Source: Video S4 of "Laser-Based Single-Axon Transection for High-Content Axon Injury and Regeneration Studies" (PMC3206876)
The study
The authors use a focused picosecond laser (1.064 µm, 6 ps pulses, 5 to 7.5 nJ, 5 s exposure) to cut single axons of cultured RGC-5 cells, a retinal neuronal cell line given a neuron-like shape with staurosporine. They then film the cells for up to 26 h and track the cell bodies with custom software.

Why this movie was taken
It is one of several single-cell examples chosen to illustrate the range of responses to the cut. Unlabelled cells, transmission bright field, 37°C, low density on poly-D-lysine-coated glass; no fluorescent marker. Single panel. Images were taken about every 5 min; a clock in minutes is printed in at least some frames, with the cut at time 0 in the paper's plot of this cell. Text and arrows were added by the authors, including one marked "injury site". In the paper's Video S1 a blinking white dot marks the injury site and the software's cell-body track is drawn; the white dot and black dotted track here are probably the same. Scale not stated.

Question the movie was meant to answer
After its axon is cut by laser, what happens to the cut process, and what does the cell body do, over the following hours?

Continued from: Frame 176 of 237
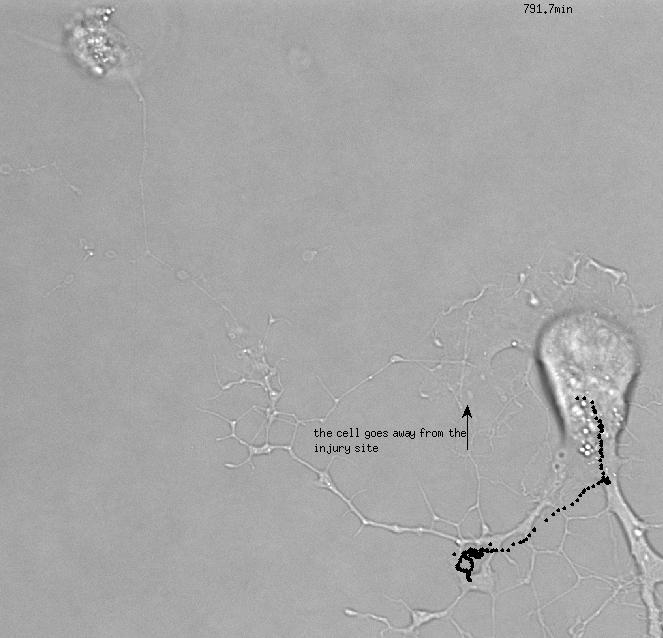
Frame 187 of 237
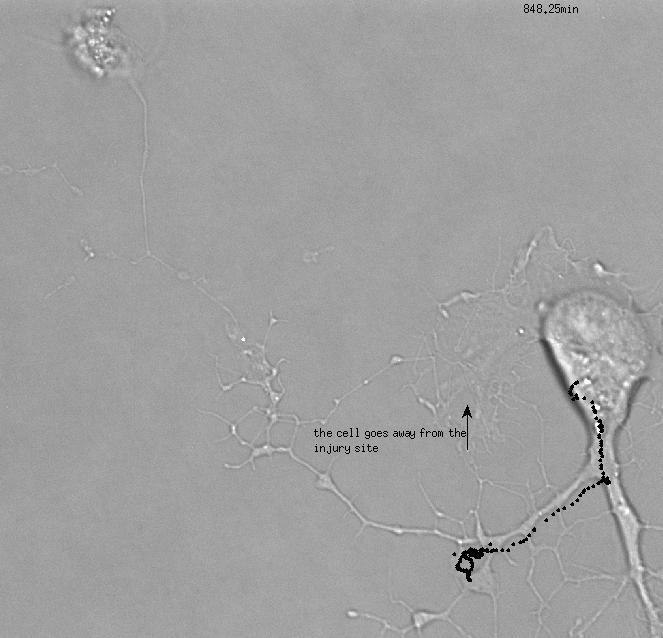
The cell is restoring its link to the regrown stump while its body inches forward, so the tether's thinning was temporary. A flat, veil-like sheet of cytoplasm opens at the tether's root by 802 min, then narrows by 812 to 817 min into a smooth, continuous band. By 848 min this band is straight and meets the lower process in a Y below the body. Cytoplasm probably refilled a surviving link, and tension then drew its edges in; renewed microtubule support is possible but not visible.

The body advances only about a quarter of its width, its front rounding above a narrowing neck. The large vacuoles line up in that neck and become less conspicuous, as expected if the rear is being squeezed. The lower process loses its broad swelling and slims, perhaps under the same pull.

The leading sheet ruffles throughout and pushes out a peaked edge by 848 min, while fine fibres fan through its older region and the looping branch's node persists. The stump's arbor and the beaded, granular distal remnant hold steady.

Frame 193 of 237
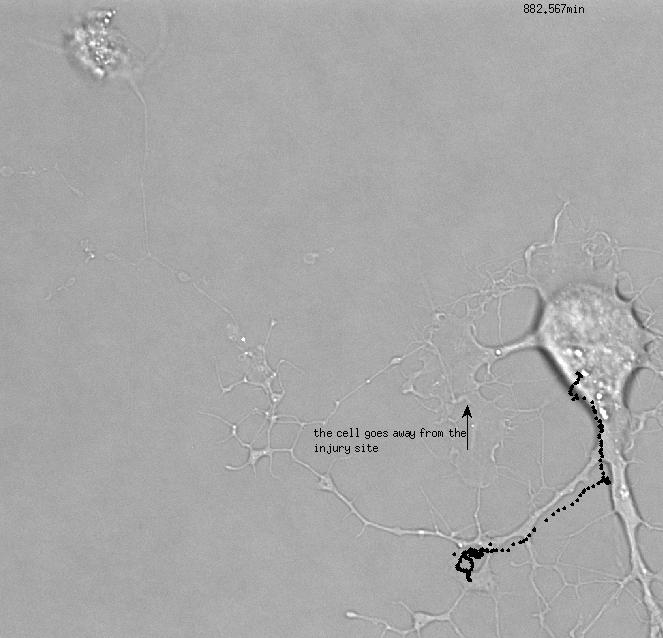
The cell is breaking up its broad leading sheet into separate processes while its body almost stops. At 853 min the sheet still joins the body's flank, but by 859 min smooth inward-curving gaps open beside it. These enlarge mainly by 871 min, leaving a tapered stalk with a bright granule at its base. Similar scalloped edges form on the body's opposite flank. Membrane between adhesions has probably withdrawn under cortical tension, with attached strips persisting as stalks. In other neurons, lamellae can condense into neurites this way with microtubule entry, but here the stalk could be only a retraction remnant.

At the front, the ruffled peak gives way to spikes and curled threads, with a long protrusion by 883 min and a thin veil still behind it, so protrusion has become narrower, not stopped.

The tether to the stump stays thick, and the regrown arbor and looping branch's node hold. The distal threads fade and return with focus, so their faintness is not evidence of degeneration.

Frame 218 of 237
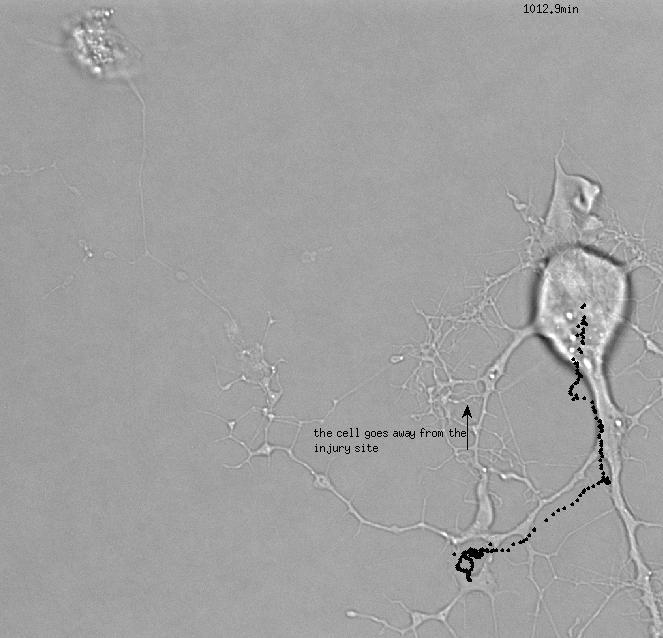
The cell body is crawling again, covering roughly three-quarters of its width in 130 minutes, now led by a narrower front. By about 904 min the spikes ahead of it have given way to a tapered lamella with a folding tip, which keeps ruffling while branched filopodia replace the sheet beside it. Concentrating actin-driven protrusion in one place probably gives the body a more directed pull. Behind, its vacuole-filled rear narrows into the lower process.

The stalk I thought could be only a retraction remnant is becoming a neurite: it lengthens, thickens and branches. Facing it, a branch rising from the stump flares at its outer end from about 898 to 904 min and forms a flat, veil-like swelling by 957 min. The thick part then shifts along the branch toward the stump, reaching its root by about 1003 to 1013 min. So it behaves partly as a mobile packet of membrane and cytoplasm, not only as growth from the stump. The stalk's extension meets this branch, and by 1013 min they look continuous, although bright field cannot prove membrane fusion.

The looping branch instead thins to a faint thread ending at a bulb, so its cytoplasm may be withdrawing. The main branches of the injured stump's arbor largely hold.

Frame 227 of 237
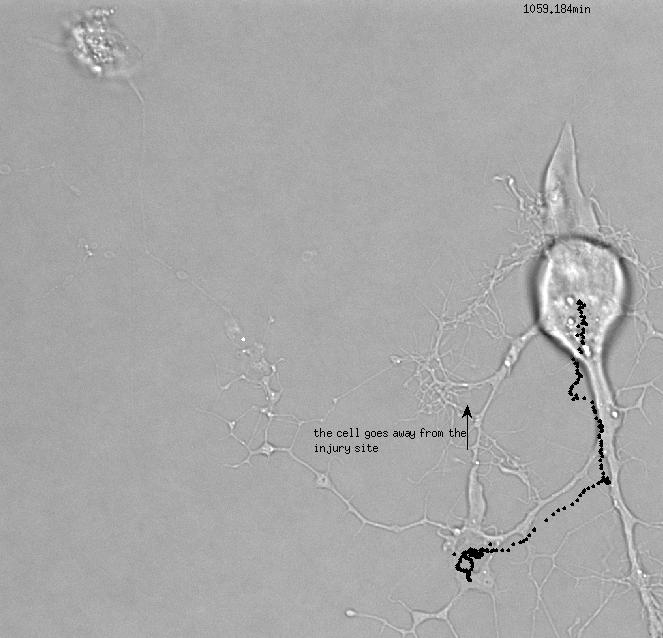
The cell is reshaping its front into a single pointed lamella while its body nearly stops, advancing only about an eighth of its width or less. The fold at the tip opens into a smooth lobe by 1028 min and merges with the neighbouring spike into a spear by 1059 min, probably as ruffled membrane settles onto the glass and actin protrusion narrows. Behind, the body becomes more flask-shaped above its slim neck, as expected if cortical tension squeezes the rear.

The packet at the root of the stump's branch gathers into a round swelling by 1018 to 1028 min, then stretches into a spindle that creeps back away from the stump, reversing its earlier direction. Such two-way movement fits cytoplasm shifting along a soft process under changing tension. The vacuole-bearing swelling on the body's new neurite likewise slides a little toward the body. The link between them remains apparently continuous, so it outlasts these shifts.

Beside this neurite, the mesh gathers into a dense filopodial tuft. The stump's main branches hold.

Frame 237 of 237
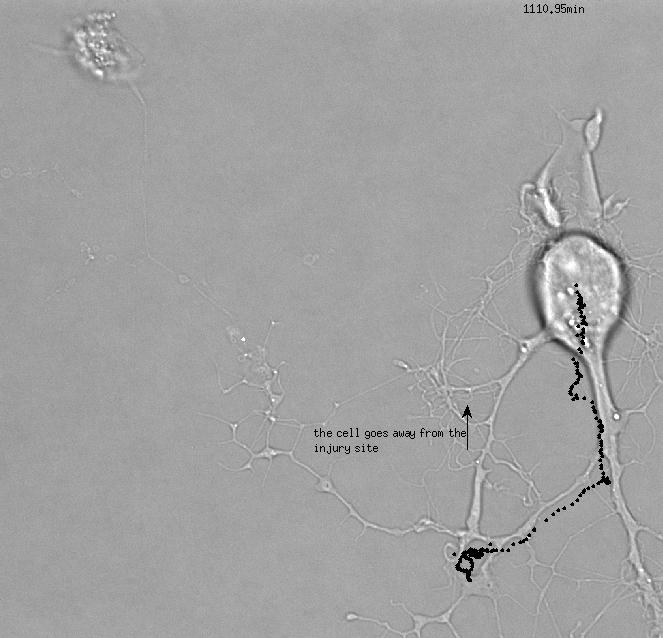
The cell's leading lamella is splitting, so the single spear I described was a transient shape. Its tip folds into a knob by 1085 min. By 1095 min its sheet draws in between two peaks, and by 1111 min a firm strand with a swollen tip stands beside a thinner arm, with a faint veil between them. A thick, curled fold builds at that arm's base. Cortical tension has probably pulled back poorly attached membrane while actin protrusion continues at the anchored points. The body gains only about a sixth of its width.

The vacuole-bearing swelling slides to the new neurite's root, fitting inward cargo movement, while the spindle on the stump's branch thins into a smooth taper, as if its cytoplasm is spreading out. Their link stays continuous, and the filopodial tuft loosens into long threads.

At the end, the injured cell has survived, regrown a branched stump, now sparser than at its richest, and crawled away while still tethered to it. The distal part remains only as a granular mass with beaded, partly broken threads that no longer remodel visibly, so it has probably degenerated, with no proven reconnection.

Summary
The RGC-5 cell body supplies membrane and cargo to its processes, which adhesions, actin and probably microtubules hold against tension. (The line's retinal ganglion origin is disputed, though staurosporine does give it axon- and dendrite-like processes; PMC4684327.) The cut broke the axon by 21 min, and both sides withdrew. Neurites across the body also withdrew, probably through calcium entry and actomyosin contraction. The body stayed refractile, suggesting that the stump resealed. Sprouting began around 80 to 88 min, and by 177 min a branched arbor covered the gap. Until about 490 min the cell mostly exchanged filopodia with little net gain.

The body then crawled behind a ruffling lamella, slowed at about 620 min, turned, and continued in bouts to 1111 min, covering about three body widths in net displacement. It stayed tethered to the anchored stump, whose arbor was thinned to a coarser frame, and a new neurite grew from its flank.

The distal part contracted, formed a smooth bleb and kept threads to the gap for hours. From 471 min its threads beaded together while the bleb's edge faded; the bleb was mostly gone by about 646 min, leaving a granular mass and fixed beads. Focus adds flicker, but the regrown arbor stayed sharp as the beading began, so this is probably degeneration.

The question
The movie answers this partly. The proximal process retracts (frame 16), regrows (46 to 61) and persists, sparser, to the end. The distal part contracts, holds for hours and then probably degenerates (109 to 146). Whether it was axon or a second cell remains open. A distal thread looked continuous with the regrown arbor from about 155 min, yet the distal part still failed. So any contact did not rescue it, unlike the reconnection the authors report in Video S2.

The body's behaviour is clear: nearly stationary for about eight hours, then migrating in bouts (113 to 237). The authors' "away" needs care. Judged from the body outline and the marked cut level, distance from the injury rises by about a quarter during the first leg, then falls to less than a tenth above its starting value. The cell therefore goes partly around the site. Without an uncut control, neither migration nor its direction can be attributed to injury.

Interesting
First, the looping branch at 247 and 510 min keeps nearly the same nodes as a beaded branch present before the cut, and a faint thread marks that path in between. Adhesive remnants may guide regrowth. I am confident of the match, less so of guidance. Membrane dye and paxillin imaging, with selective laser removal of remnants, would test this.

Second, the distal part fails abruptly after nearly eight quiet hours, shortly before the body starts to move. In Video S1 an isolated process follows a similar course: hours of activity, a bleb beside granules, then fading and fragmentation. That makes a degenerating fragment plausible without a second cell, and prolonged activity is no proof of a nucleus. The timing may be chance. A nuclear label with a cytoplasmic dye before cutting, then calcium and viability reporters, would settle its identity; cutting the distal threads early would test whether their failure affects migration.

Third, the regrown arbor forms closed loops, and by 1013 min the body's new neurite meets a branch of its own stump, along which a packet of cytoplasm slides first toward the stump and then back. This may reflect weak self-avoidance or self-fusion. Contact is convincing; fusion is a guess. Photoactivating a cytoplasmic protein on one side would give only ambiguous evidence because both sides share a body, so electron microscopy of the junction should be added.

